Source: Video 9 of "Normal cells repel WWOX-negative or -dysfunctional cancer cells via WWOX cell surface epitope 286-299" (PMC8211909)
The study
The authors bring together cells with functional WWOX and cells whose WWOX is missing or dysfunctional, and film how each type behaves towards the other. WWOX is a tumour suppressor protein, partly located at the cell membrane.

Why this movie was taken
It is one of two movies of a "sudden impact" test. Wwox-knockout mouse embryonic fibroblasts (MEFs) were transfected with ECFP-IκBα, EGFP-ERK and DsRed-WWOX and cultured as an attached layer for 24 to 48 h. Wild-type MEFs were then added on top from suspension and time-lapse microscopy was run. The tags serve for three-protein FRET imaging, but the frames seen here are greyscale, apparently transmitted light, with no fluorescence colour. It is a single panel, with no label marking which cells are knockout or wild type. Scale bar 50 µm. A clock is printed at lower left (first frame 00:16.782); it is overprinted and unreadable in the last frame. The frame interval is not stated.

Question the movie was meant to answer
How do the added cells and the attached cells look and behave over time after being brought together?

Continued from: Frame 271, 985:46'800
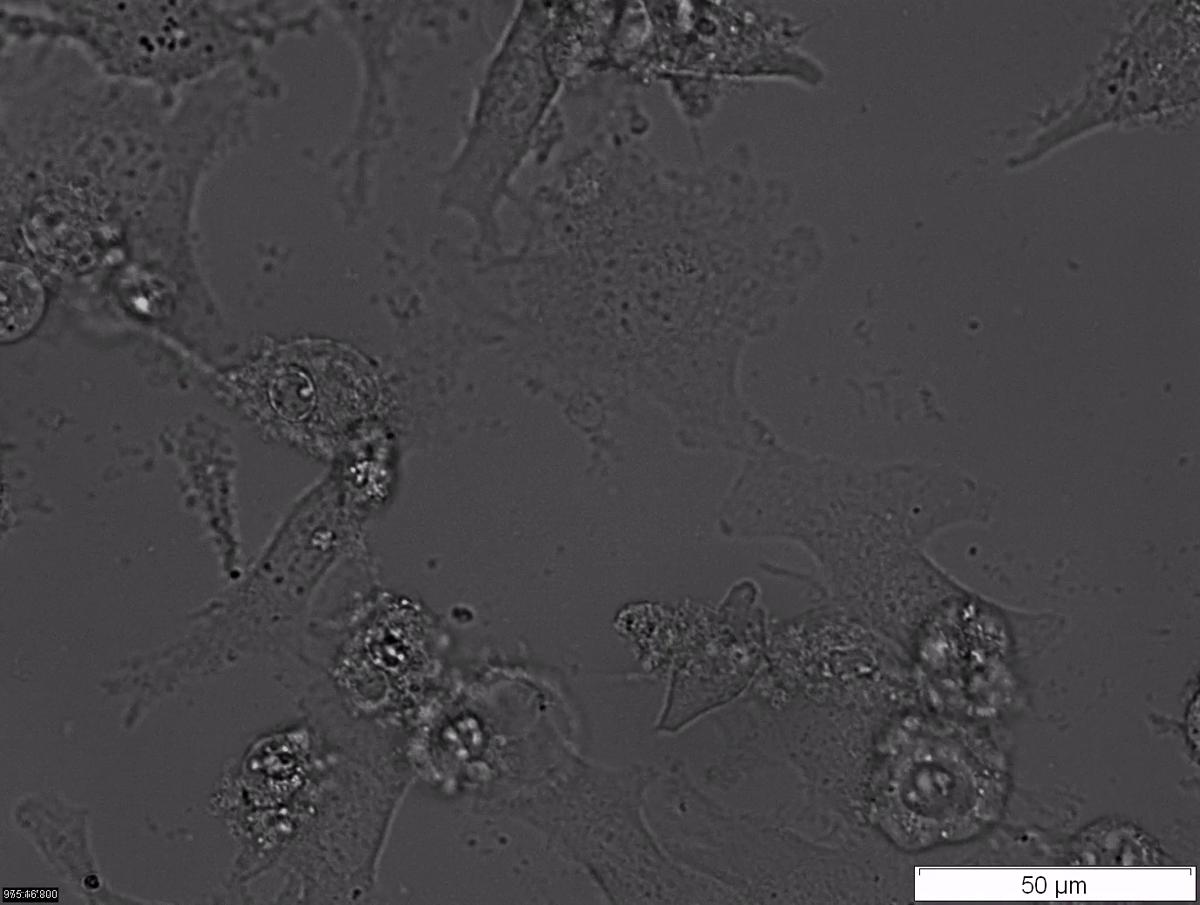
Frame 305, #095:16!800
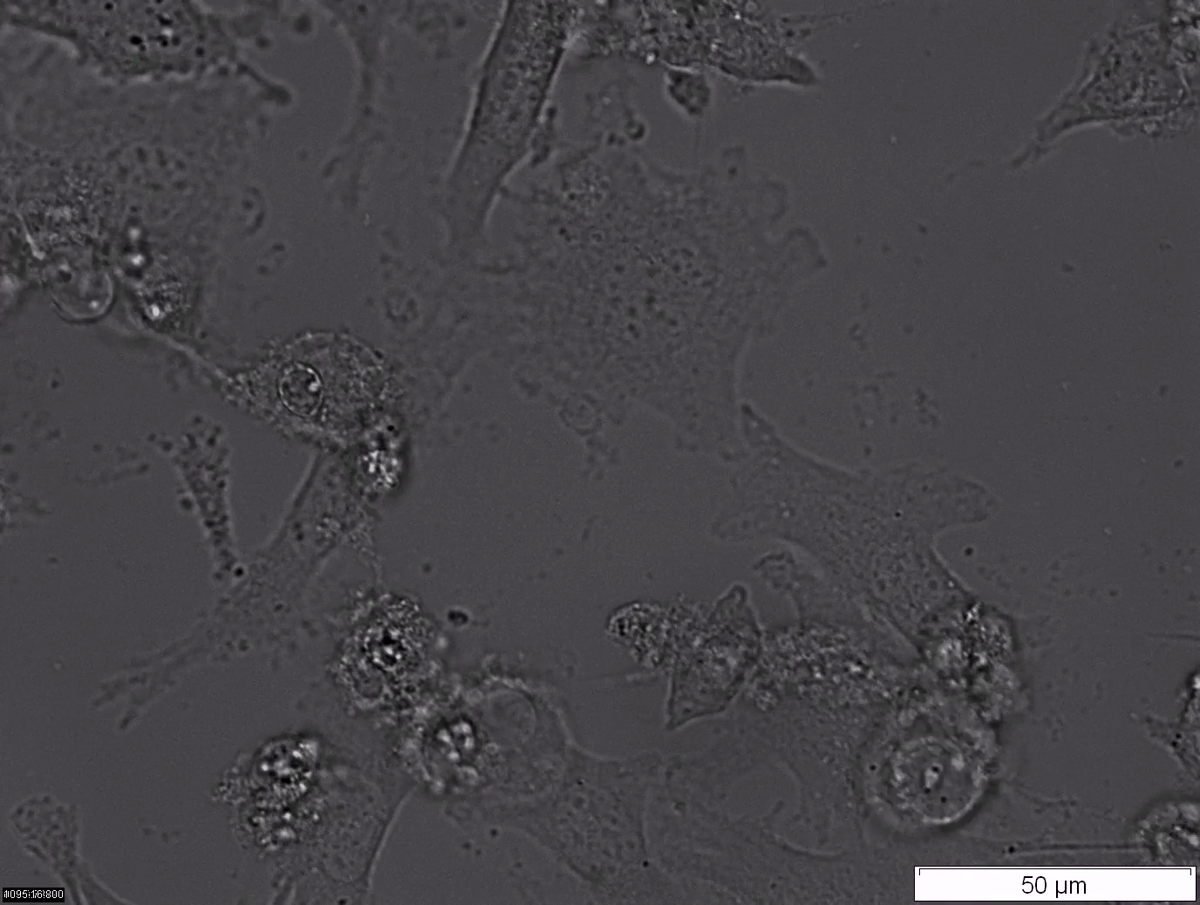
Tension and tethers, more than steady crawling, seem to move the rounded attached cells now. The granular cell at lower right is drawn about 15 µm outward, opening a gap from the far-right cell by mid-interval, then reverses and ends pressed against it again. Fine fibres remain on its outer side, so it was probably pulled toward a neighbour there and recoiled as those links weakened. Its nucleus stays distinct and it neither blebs heavily nor fragments, so the trip suggests weak anchorage rather than death.

The right-hand thin cell loses the pointed corner beyond the far-right cell early on but stays broad and joined to the disc, so its retraction is local.

At upper left, the rounded body changes position and outline, ending as a crescent-rimmed bulge against the granular region. That weakens my shed-cell reading; a large, mobile bleb is equally plausible. The lower central pair's bubble persists in a less rounded outline, so it had probably not ruptured. A thin cell has spread out from beneath it, however, so an overlapping nucleus could now add to that outline.

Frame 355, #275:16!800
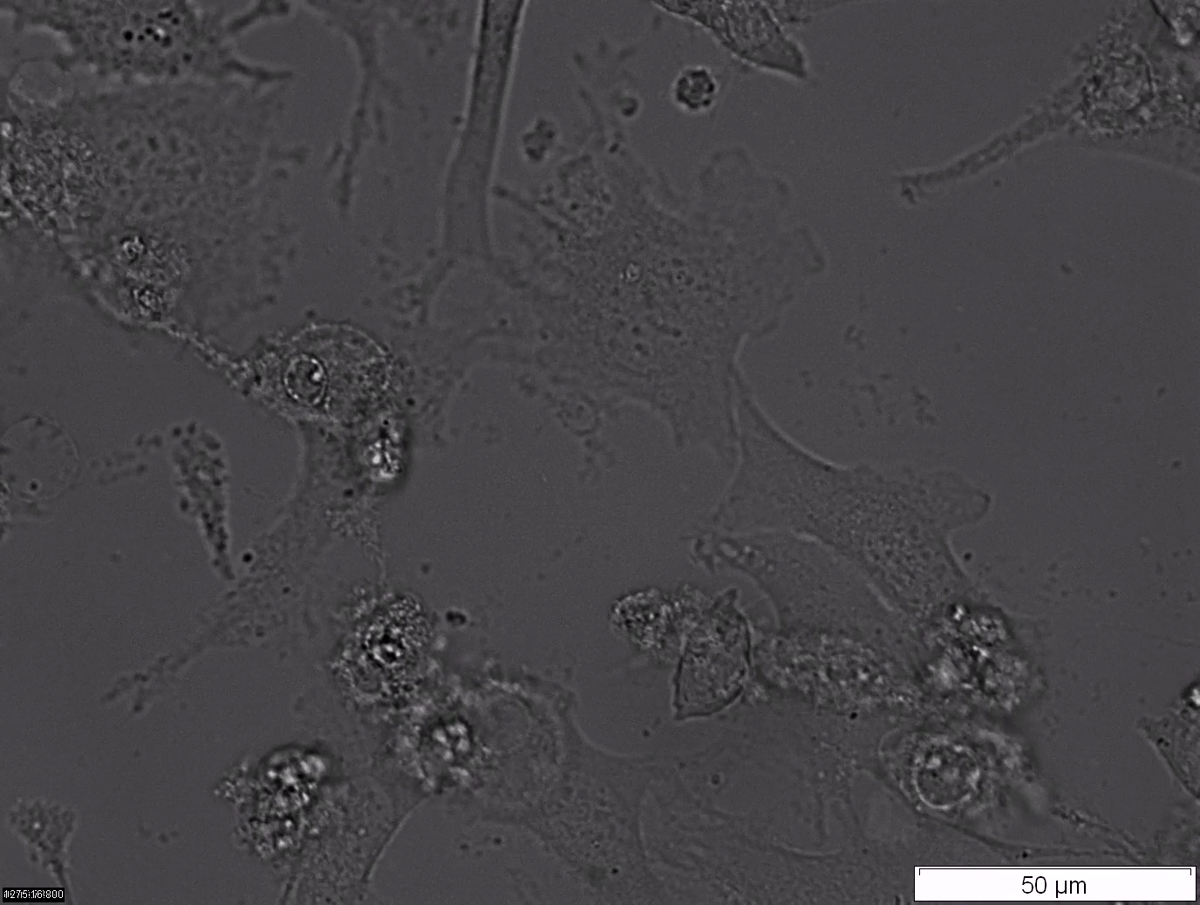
Several attached cells now switch from recoil to renewed spreading. The upper-right cell extends a process about 20 µm into open substrate toward the network, probably by actin-driven protrusion, so loss of anchorage has not disabled it. The rounded cell at lower right loses its tall profile late in the interval and draws out at both ends, its nucleus still distinct, which favours partial re-spreading over death.

At upper left, the crescent-rimmed bulge becomes an oval body with internal spots resembling nucleoli, then flattens into the granular region. That makes a cell more likely than a bleb, contrary to my last leaning. A pale, nearly empty ring about 15 µm across appears nearby, perhaps a released bleb or vesicle.

Retraction continues elsewhere. At the top, the attached cell's process over the disc narrows into a taut shaft, and a small body separates from a neighbouring cell and becomes knobby, probably shed material. The disc's left flank thins into strips and hollows, but it stays joined to the right-hand thin cell.

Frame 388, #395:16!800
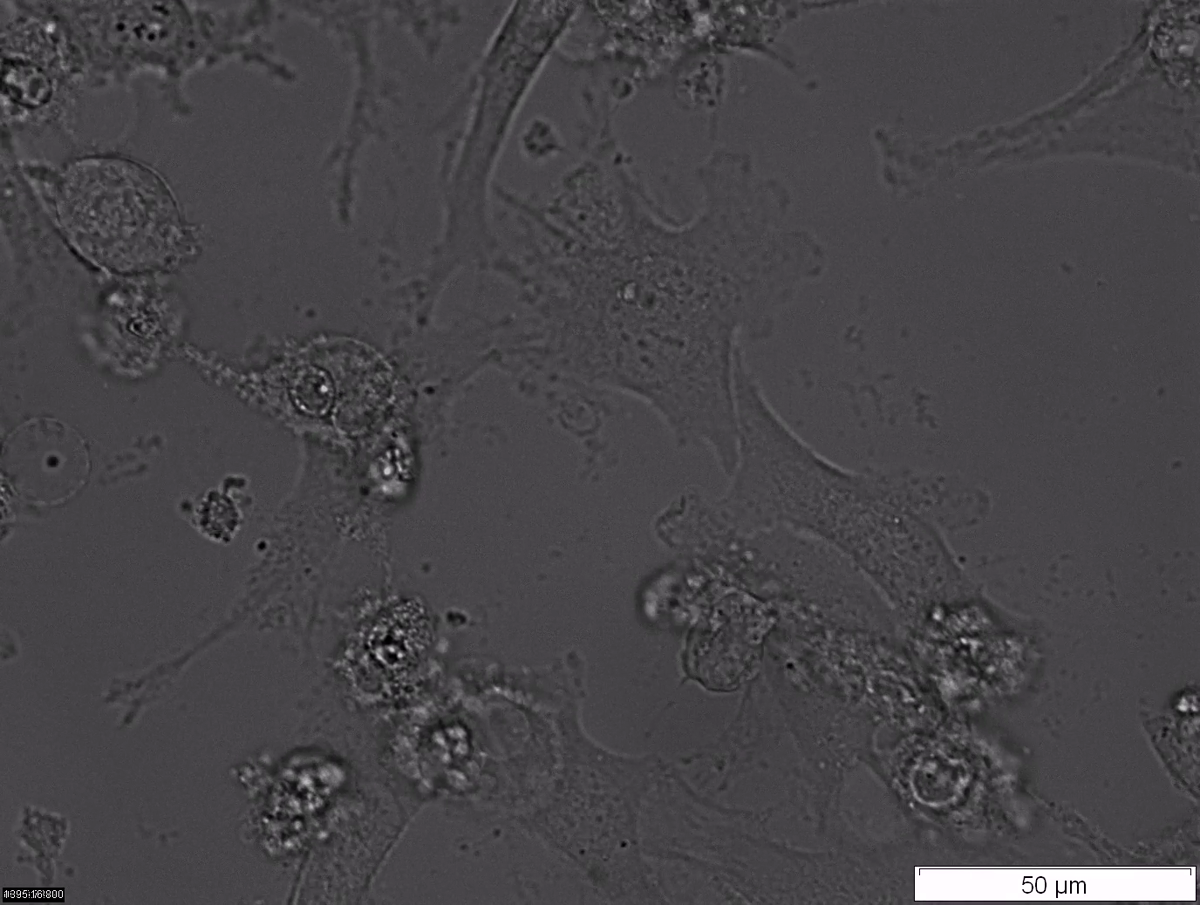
The upper-left sheet suddenly loses its hold. It stays spread about 45 µm wide for most of the interval, then collapses late into a smooth-edged oval and tightens further to about 23 µm. Actomyosin recoil after adhesion failure fits best, though swelling or a large bleb could contribute. The nearby granular body rounds up and looks blebbed, yet its tether to the oval cell holds. The sheet's identity is uncertain, and no contact visibly triggers the collapse.

The tapered granular body above the left-hand thin cell contracts early into a knobbly remnant, probably a dying cell or fragment. A particle now wanders inside the pale ring, supporting a fluid-filled vesicle or released bleb.

In the right-hand network, the triangular sheet rounds into bulges, while a thin lobe extends beside it. A top attached cell also becomes thick and refractile, but the upper-right cell fans out its process tip. The left-hand thin cell's outer lobe narrows, so retraction still affects both early-spread and late-spread cells.

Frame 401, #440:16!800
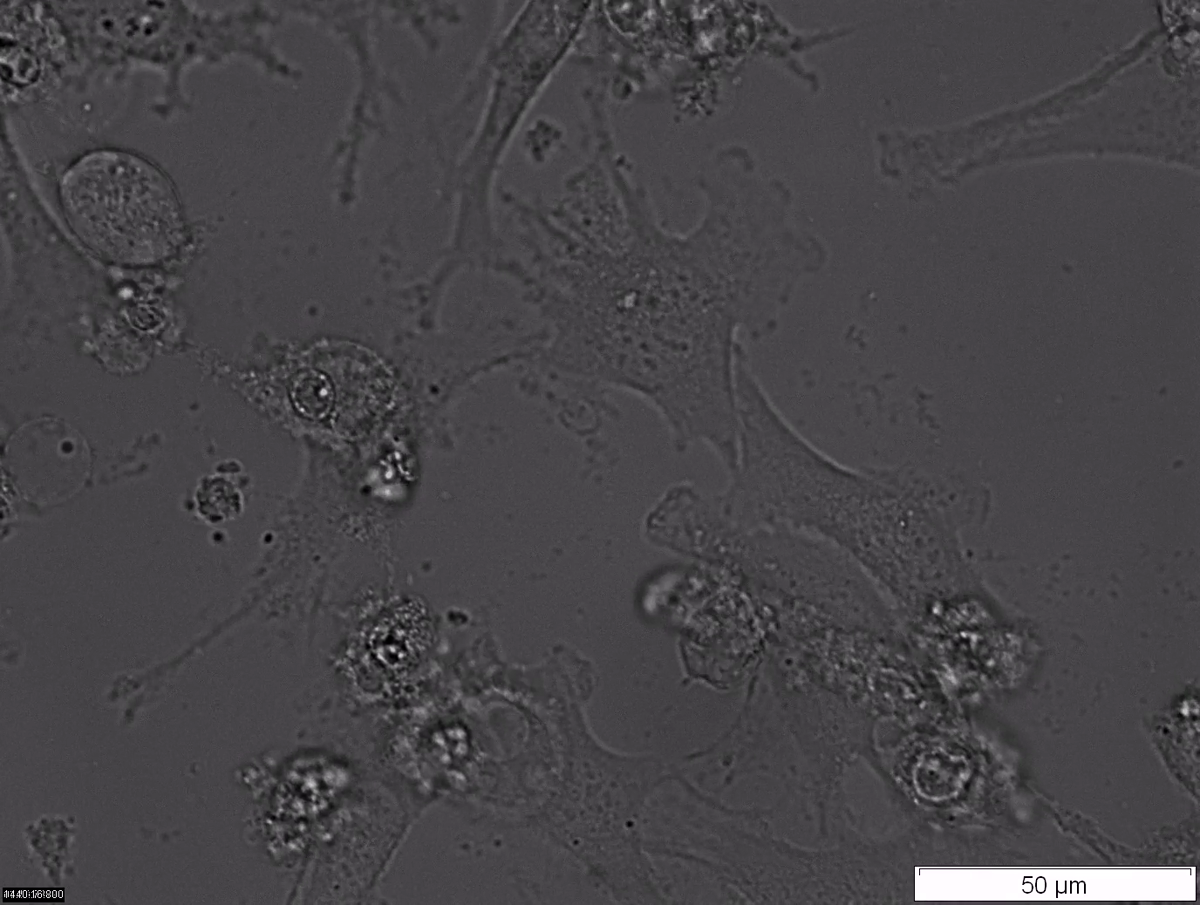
The long-lived tether at upper left is finally giving way. The cytoplasm-filled link between the granular body and the oval cell thins mainly late in the interval to a faint, beaded trail, as expected when a process empties into a retraction fibre. The oval cell keeps its pointed end and does not visibly recoil, so either a fine strand still holds or little tension remained. The granular body loses its tall, blurred profile and flattens into a vesicle-rich patch.

Above it, the collapsed sheet tightens into a smoother oval. This looks like continued cortical contraction, and it neither re-spreads nor fragments. A thin cell with a taut margin becomes distinct beneath its outer side.

In the right-hand network, the smooth bulge becomes folded and granular while the neighbouring lobe pushes slightly outward. The right-hand thin cell thins at its far corner but stays spread and joined to the disc. The particle keeps wandering inside the pale ring, consistent with a fluid interior.

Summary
Fibroblasts balance integrin grip, actin-driven protrusion and actomyosin contraction. Here that balance shifted in opposite directions in two groups defined by shape. Over 24 h, imaged every 15 min, the cells that began round (00:16) adhered and mostly became thin discs by about clock 45; the late bottom cell flattened by 225. The network already spread at the start lost bridges from the first interval and broke on the right between 45 and 105. By 360 several of its cells had rounded, trailing retraction fibres, and remaining tethers then pulled some together (405–450). The lower central pair cycled through blebs (435–600), then one cell kept a bubble. The broad attached cell beside the disc let go and rounded between 630 and 825. At the end (1440) the disc and right-hand thin cell remained spread and joined, though both had thinned locally, and the left-hand thin cell had narrowed. Some attached cells still protruded, notably the upper-right cell (1095–1275).

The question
The movie answers this only partly. Some cells spread, touch and stay flat (360, 570, 975, last frame), while others retract, round and bleb, and a few look badly injured. Shape does not reveal genotype. In the companion FRET recording of the same field, sensor signal, expected only in transfected knockout cells, fills the initially round disc as well as the right-hand network and far-right cells; the right-hand thin cell is weak. The blebbing lower central pair and the left-hand thin cell show essentially none, so they could be wild type or untransfected knockout cells. The movie's legend reports blebbing and apoptosis in the wild-type cells. The pair could fit that only if it includes wild-type cells that had settled before filming.

The movie does not show that WWOX or contact causes the damage. Some retractions began away from newly spread cells, one cell moved toward such a cell, sensor-positive cells also rounded, and some cells re-spread. In the reciprocal movie, with wild-type cells attached and knockout cells added, most of the layer stays spread, but it is much denser, so it is not a clean control. Death is never proven.

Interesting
Rounded cells moved in sudden jumps along tethers, about 14 µm within 15 min for the far-right cell (435–450). Stored tension may gather weakly anchored cells into clusters, so apparent attraction need not be recognition. I am fairly confident. Cutting tethers by laser, or inhibiting myosin with blebbistatin, should abolish the jumps.

The oval cell's nucleus became round, with a clear nucleolus, as the cell lost its spread shape (735–825), and stayed so. In MEFs, disrupting the actin cap raises nuclear height [PMC5974301], so released tension could explain it; early swelling injury is an alternative. I am moderately confident. Nuclear height and a viability dye could separate these.

In the lower central pair, earlier blebs were lost, but one bubble persisted from about 615 to at least 1095. A ring remains at the end, though the nucleus of an underlying thin cell could form it. The cortex may have lost its ability to reassemble under the membrane. After UV and cold shock, reversible blebs differ from a single irreversible nuclear bubble, which is retarded in Wwox-knockout MEFs and at 37 °C [PMC4480731]; whether this bubble is related is a guess. Confidence is low. Live actin and nuclear-envelope reporters with annexin V, caspase and propidium iodide would test it.

